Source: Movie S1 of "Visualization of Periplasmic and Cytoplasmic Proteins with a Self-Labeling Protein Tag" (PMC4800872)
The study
The authors test whether HaloTag, a self-labelling protein tag that covalently binds an added fluorescent ligand, can be used to image proteins in two compartments of Escherichia coli, the cytoplasm and the periplasm.

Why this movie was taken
It follows live cells in which chromosomal dsbA is replaced by a dsbA-HaloTag fusion. DsbA is an enzyme normally exported to the periplasm. Mid-exponential cells were labelled with 0.5 µM TMR ligand, washed extensively and imaged on an agarose pad by epifluorescence with a 100× objective. Single greyscale panel; brightness reports TMR bound to the fusion (or sfGFP, if this is Movie S2). Exposure 200 ms; printed clock 0 to 19.8 s over 100 frames, about 0.2 s apart. Scale bar 1 µm.

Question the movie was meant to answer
Where in the cells is the tagged DsbA signal, and does its distribution change or move over time?

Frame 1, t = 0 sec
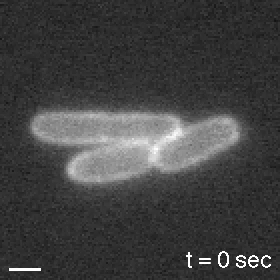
These three *E. coli* cells hold most of their visible DsbA fusion in the envelope, as expected if it has been exported to the periplasm, the thin compartment between inner and outer membranes. The order of the supplement makes this most probably Movie S2, the DsbA-sfGFP strain imaged without dye as the comparison for DsbA-HaloTag. DsbA normally crosses the inner membrane unfolded, through the SRP-Sec route, then folds and donates disulfide bonds to other arriving proteins; DsbB reoxidises it. Superfolder GFP, unlike ordinary GFP, can fold and form its chromophore after that route [PMC3962181].

The signal traces a nearly continuous rim around sides and poles, with a dimmer interior still well above background. In epifluorescence, periplasm above and below the focal plane probably supplies much of that interior light. Unexported fusion remains possible, because overproduced sfGFP carrying the DsbA signal peptide can fold too early and stay in the cytoplasm [PMC2396501]. A rim alone also cannot separate soluble periplasmic protein from membrane-associated protein.

The brightest stretches lie where neighbours touch, most likely because two envelopes add their light there, not because DsbA gathers at contacts. The long cell, nearly 5 µm, may be approaching division, but no labelled septum crosses it; the two shorter cells, about 3 µm each and end to end, are probably recent sisters. One frame cannot show mobility: a uniform rim fits either diffusing or immobile protein.

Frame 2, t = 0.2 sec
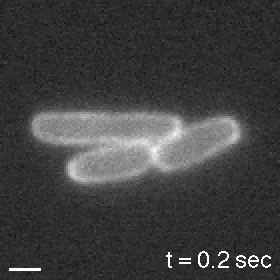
The DsbA pool keeps its envelope distribution over this interval: all three cells retain a continuous rim with a dimmer interior, and no lasting patch forms. The signal slips by about 3%, probably the start of photobleaching. The free poles of the two shorter cells brighten by roughly 10 to 20%, and the long cell weakens a little where it meets its neighbour. These changes exceed what the interior shows over a similar area, so they may be chance differences in how many molecules occupied each stretch during the exposure, but a single pair of frames does not show DsbA being recruited to a pole.

An unchanged rim does not mean still molecules. Soluble GFP-sized proteins in the *E. coli* periplasm have been measured elsewhere at roughly a few µm²/s. At that rate, a molecule would wander about a micron during one 200 ms exposure, and the steady rim would be a time-averaged blur of constant exchange. Evenly spread immobile fusion would give the same average rim, so mobility remains undecided.

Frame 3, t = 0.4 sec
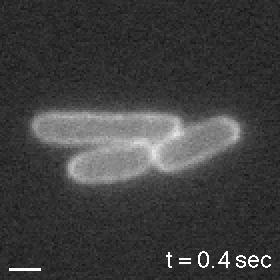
The DsbA pool again shows no net redistribution: all three cells keep the same envelope rim and dimmer interior, a little dimmer overall. The brighter cap at the free pole of the short cell alongside the long one has weakened by about 10% since 0.2 s, with no patch appearing farther along its envelope. A brightening this short fits a chance surplus of fusion that disperses within one exposure better than DsbA gathering at a pole. By contrast, the bright stretches where cells touch persist, as expected if they come from two overlapping envelopes.

A large, slow cluster of fusion protein should stay recognisable from one exposure to the next, perhaps shifting slightly, and none does. That makes big, bright aggregates in the envelope less likely in these cells, but small ones could be hidden.

The finest graininess is noise. The rim also carries faint patches a few tenths of a micron long that mostly change between frames, and independent photon noise would not spread over such lengths. Changing numbers of mobile molecules could produce them; blinking of the fluorophore is the main alternative. Individual molecules are not resolved.

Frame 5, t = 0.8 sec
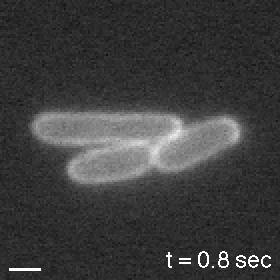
The DsbA pool stays spread around the envelope, with no net redistribution in 0.4 s, while rim and interior together lose about 3 to 4% of their signal. All three cells keep a closed rim and dimmer interior. Where the two shorter cells meet pole to pole, the signal sharpens into a bright point at 0.6 s and softens again by 0.8 s, with no spot moving away along either envelope. That is a brief fluctuation on an already bright overlap, not lasting assembly of DsbA at the poles.

The fluorescent pool gains almost nothing here, so bleaching can only shrink it. Newly made sfGFP fusion would be dark at first, because export, folding and chromophore formation take minutes or longer. Growth is also too slow to matter: at a typical doubling time of about half an hour, a 3 µm cell lengthens only about a nanometre per second. Any later redistribution would therefore more likely reflect movement of existing protein than new synthesis or growth. Individual mobility remains unresolved.

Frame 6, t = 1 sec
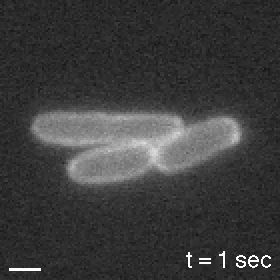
The DsbA pool stays in the envelope, although the rim is less distinct along parts of the long cell and the sides of the short cell beside its end. The other short cell keeps a crisp rim, and the pole-to-pole contact stays bright. The long cell's contact with its neighbour looks weaker, but no new patch appears nearby to suggest that DsbA moved there. Total signal slips by another 2 to 3%, and is now about a tenth below its value at 0 s; rim and interior have both dimmed in all three cells, as photobleaching would do.

A softer rim over an interior that is still lit should not be read as DsbA returning to the cytoplasm: Sec export is effectively one-way, and folded DsbA has no known route back across the inner membrane. A slight tilt or focus shift, or chance local variation in the number of fluorescent molecules, is more likely, since a rim this thin loses contrast easily. The long cell's outline also shows a faint mid-cell step, but no labelled septum crosses it, so this is not evidence of division.

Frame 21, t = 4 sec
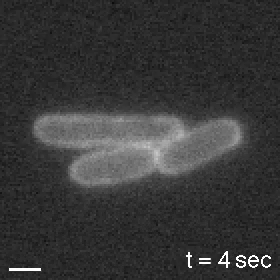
The DsbA fusion keeps its envelope distribution over these 3 s while its signal fades: rim, interior and cell contacts are all dimmer in all three cells, and no region brightens in return. Photobleaching is the likeliest cause, because degradation or leakage through the outer membrane would have to be unusually fast and similar in every cell. If bleaching is the cause, the protein remains but reports less.

At the periplasmic diffusion rates mentioned earlier, 3 s would let a free molecule explore most of its own cell's periplasm. A stable rim is therefore compatible with thorough mixing, but because the whole field is illuminated, even fading cannot distinguish mixing from immobility. Bleaching one spot and watching it refill could.

The cells shift together by roughly 0.1 µm, probably pad or stage drift rather than motility. The long cell's faint mid-cell step is no longer evident, which further weakens a division reading.

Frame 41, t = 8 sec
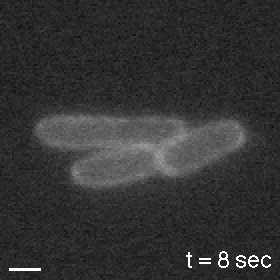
The DsbA fusion stays in the envelope over these 4 s, while rim, interior and contacts fade further in all three cells. This continued, shared loss strengthens the photobleaching reading, and no cell or region recovers. Rim and interior dimming together fits interior light coming largely from periplasm above and below focus, but a cytoplasmic pool carrying the same fluorophore could bleach similarly, so it remains possible.

The rim also reports on the compartment itself. In *E. coli* under strong osmotic upshift, the cytoplasm shrinks from the wall and periplasmic protein fills widened bays, often at the poles. No such pockets appear here, so there is no sign of gross plasmolysis, and the poles and sides remain similarly thin at this resolution.

A faint one-sided dip near the long cell's middle is visible again. Real constriction takes minutes and would not come and go over seconds, so flicker or focus change is likelier.

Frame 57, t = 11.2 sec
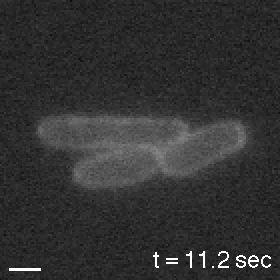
The DsbA fusion keeps its envelope distribution over these 3 s while all three cells lose nearly a fifth of their remaining signal, about the same fractional rate as over the preceding 4 s. That steady proportional loss is what continued bleaching would produce. The junction between the two shorter cells brightens to a point at 11 s and is a thin, smoother line by 11.2 s, with no signal building up beside it. The change is brief and returns the junction close to its usual share of the light, so it is a local fluctuation and not lasting departure of DsbA from the poles.

An evenly spread pool suits DsbA's job: its substrates emerge from Sec translocons, which probably work at many places over the inner membrane, so the oxidase needs to be available all around the cell. The movie shows the spread but not the enzyme activity.

The junction cannot show whether the presumed sisters have fully separated, because two periplasms this close blur into one line. The long cell's one-sided dip is less evident again, so constriction remains unsupported.

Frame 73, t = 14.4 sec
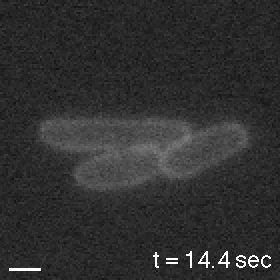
The DsbA fusion remains around the envelope of all three cells while about a sixth of the remaining signal is lost, which continued bleaching explains. No pole, side or contact gains lasting signal. The pole-to-pole contact blurs at 14 s and sharpens again by 14.2 s, so its clearer curve now is a brief fluctuation and not recruitment. The cells have shifted together by a little under 0.1 µm, again like drift of the pad or stage.

The shorter cell beside the long cell's end now shows its rim curving around the contacting pole over a dimmer interior. That fits a mainly periplasmic pool, without excluding some cytoplasmic fusion.

DsbA is known to outnumber its membrane partner DsbB and to bind it only briefly during reoxidation, so most of the fusion is probably unanchored. That favours diffusion behind the steady rim. The way local bright and dim stretches fail to last from one exposure to the next fits such exchange, though no single molecule is followed.

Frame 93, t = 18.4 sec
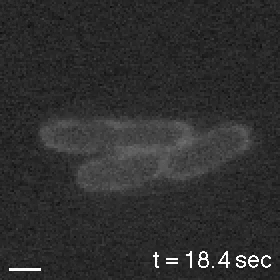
The DsbA fusion is still spread around the envelope in all three cells after 4 s, with no lasting gain at any pole, side or contact. The cells lose about another fifth of their remaining signal. The drop looks slight because little light is left, and its fractional rate is only modestly slower than before, as ongoing photobleaching would give. A brighter stretch on the long cell's flank near mid-cell is absent 0.2 s earlier, so it is not a stable cluster or a forming septum. The junction between the two shorter cells looks smeared but was a clear curve just before, another brief fluctuation.

The persistent rim suggests that the tag works outside the cytoplasm. That is not trivial: ordinary GFP exported unfolded through Sec usually fails to fluoresce in the periplasm, because it misfolds in that oxidising space, whereas superfolder GFP can mature there [PMC3962181]. Co-translational SRP targeting should also help DsbA fusions avoid folding too early. If this is the sfGFP strain, as is most likely, no dye was added, so dye stuck to membranes cannot explain the rim.

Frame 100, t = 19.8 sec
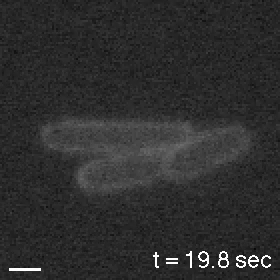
The DsbA fusion ends the movie where it began, in the envelope of all three cells, with no net movement over 20 s. The long cell's flank brightens again at 19.6 s and is back to its usual level at 19.8 s; the pole-to-pole junction, a clear curve at 19.6 s, is diffuse by 19.8 s without signal building up beside it. Both are brief local changes rather than DsbA leaving. Fading in this interval is slight, about 5%, and roughly 30% of the starting signal remains.

The rim itself gives a clue to mobility. Fixed, sparse fusion would bleach into lasting gaps and lasting bright spots. Instead, the average pattern barely changes, while patches a few tenths of a micron long come and go with little memory from one 0.2 s exposure to the next. Independent photon noise would not spread that far, and a dense immobile pool should not keep re-forming patches. Exchange of protein at a few µm²/s could produce them; blinking of fixed sfGFP or small focus changes might contribute, so this supports mobility without proving it.

So the movie supports a mainly periplasmic, evenly spread and probably mobile DsbA pool without large stable clusters. How fast single molecules move, whether some fusion stays in the cytoplasm, and whether the tagged enzyme is active need other tests.

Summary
DsbA is normally exported unfolded through SRP-Sec, then folds in the periplasm and gives disulfide bonds to arriving proteins, while DsbB in the inner membrane reoxidises it. The supplement's order makes this most probably Movie S2, DsbA-sfGFP without dye. Three *E. coli* cells hold most of their visible fusion in the envelope: at 0 s a nearly continuous rim follows sides and poles around a dimmer interior. The contacts between cells are brightest, probably because neighbouring envelopes overlap. Fading starts at once: about 11% of the signal is gone by 1 s, 43% by 8 s and 70% by 19.8 s, in rim, interior and contacts of every cell. Photobleaching is the likeliest cause, since protein loss this fast and this similar in every cell is improbable. No pole, side or contact gains lasting signal, although local stretches of rim brighten and dim from frame to frame. The cells drift together by roughly 0.4 µm over the movie, which also explains the gradual slope of the contact line in the kymograph. No division, gross plasmolysis or visible growth occurs.

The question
The movie answers the first part well. It places most of the signal in the envelope, best seen at 0 and 0.8 s, and the rim is still recognisable at 4, 14.4 and 19.8 s. Net distribution does not change: the average rim pattern stays nearly identical from start to end, and no large cluster persists or travels. Molecular movement is not seen directly, but it is favoured. Rim patches a few tenths of a micron long change with little memory over 0.2 s, which photon noise alone would not do and diffusion at a few µm²/s would. Fluorophore blinking and small focus changes remain alternatives. The frames cannot separate soluble periplasmic from membrane-associated protein or exclude some cytoplasmic fusion, and no printed label confirms the strain. The late frames are weakest, being dim and noisy.

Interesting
1. The interior stays above background to the end. Periplasm above and below focus probably explains much of it, but unexported fusion is possible; overproduced sfGFP with the DsbA signal peptide can remain in the cytoplasm [PMC2396501]. Confidence that the light is there is high; its source is uncertain. Optical sectioning, osmotic-shock fractionation and a precursor-processing blot would test it.

2. Most of the apparent slowing is simply a shrinking signal. The fractional loss is about 0.11 per second in the first second, near 0.06 to 0.07 until 11 s and about 0.05 near 18 s, so one rate does not fit the whole curve. Entry of some sfGFP into dark states at the first illumination, or two bleaching populations, could explain this. Confidence is high for the modest slowing, low for its cause. Varying light dose and pausing illumination would reveal recovery from dark states.

3. The three cells have similar signal, and the roughly 5 µm cell shows no mid-cell enrichment. This could mean even expression, with no special DsbA demand at a division site. Confidence is low with three cells and no confirmed septum. Measuring many cells with an FtsZ or other septal marker would test it.

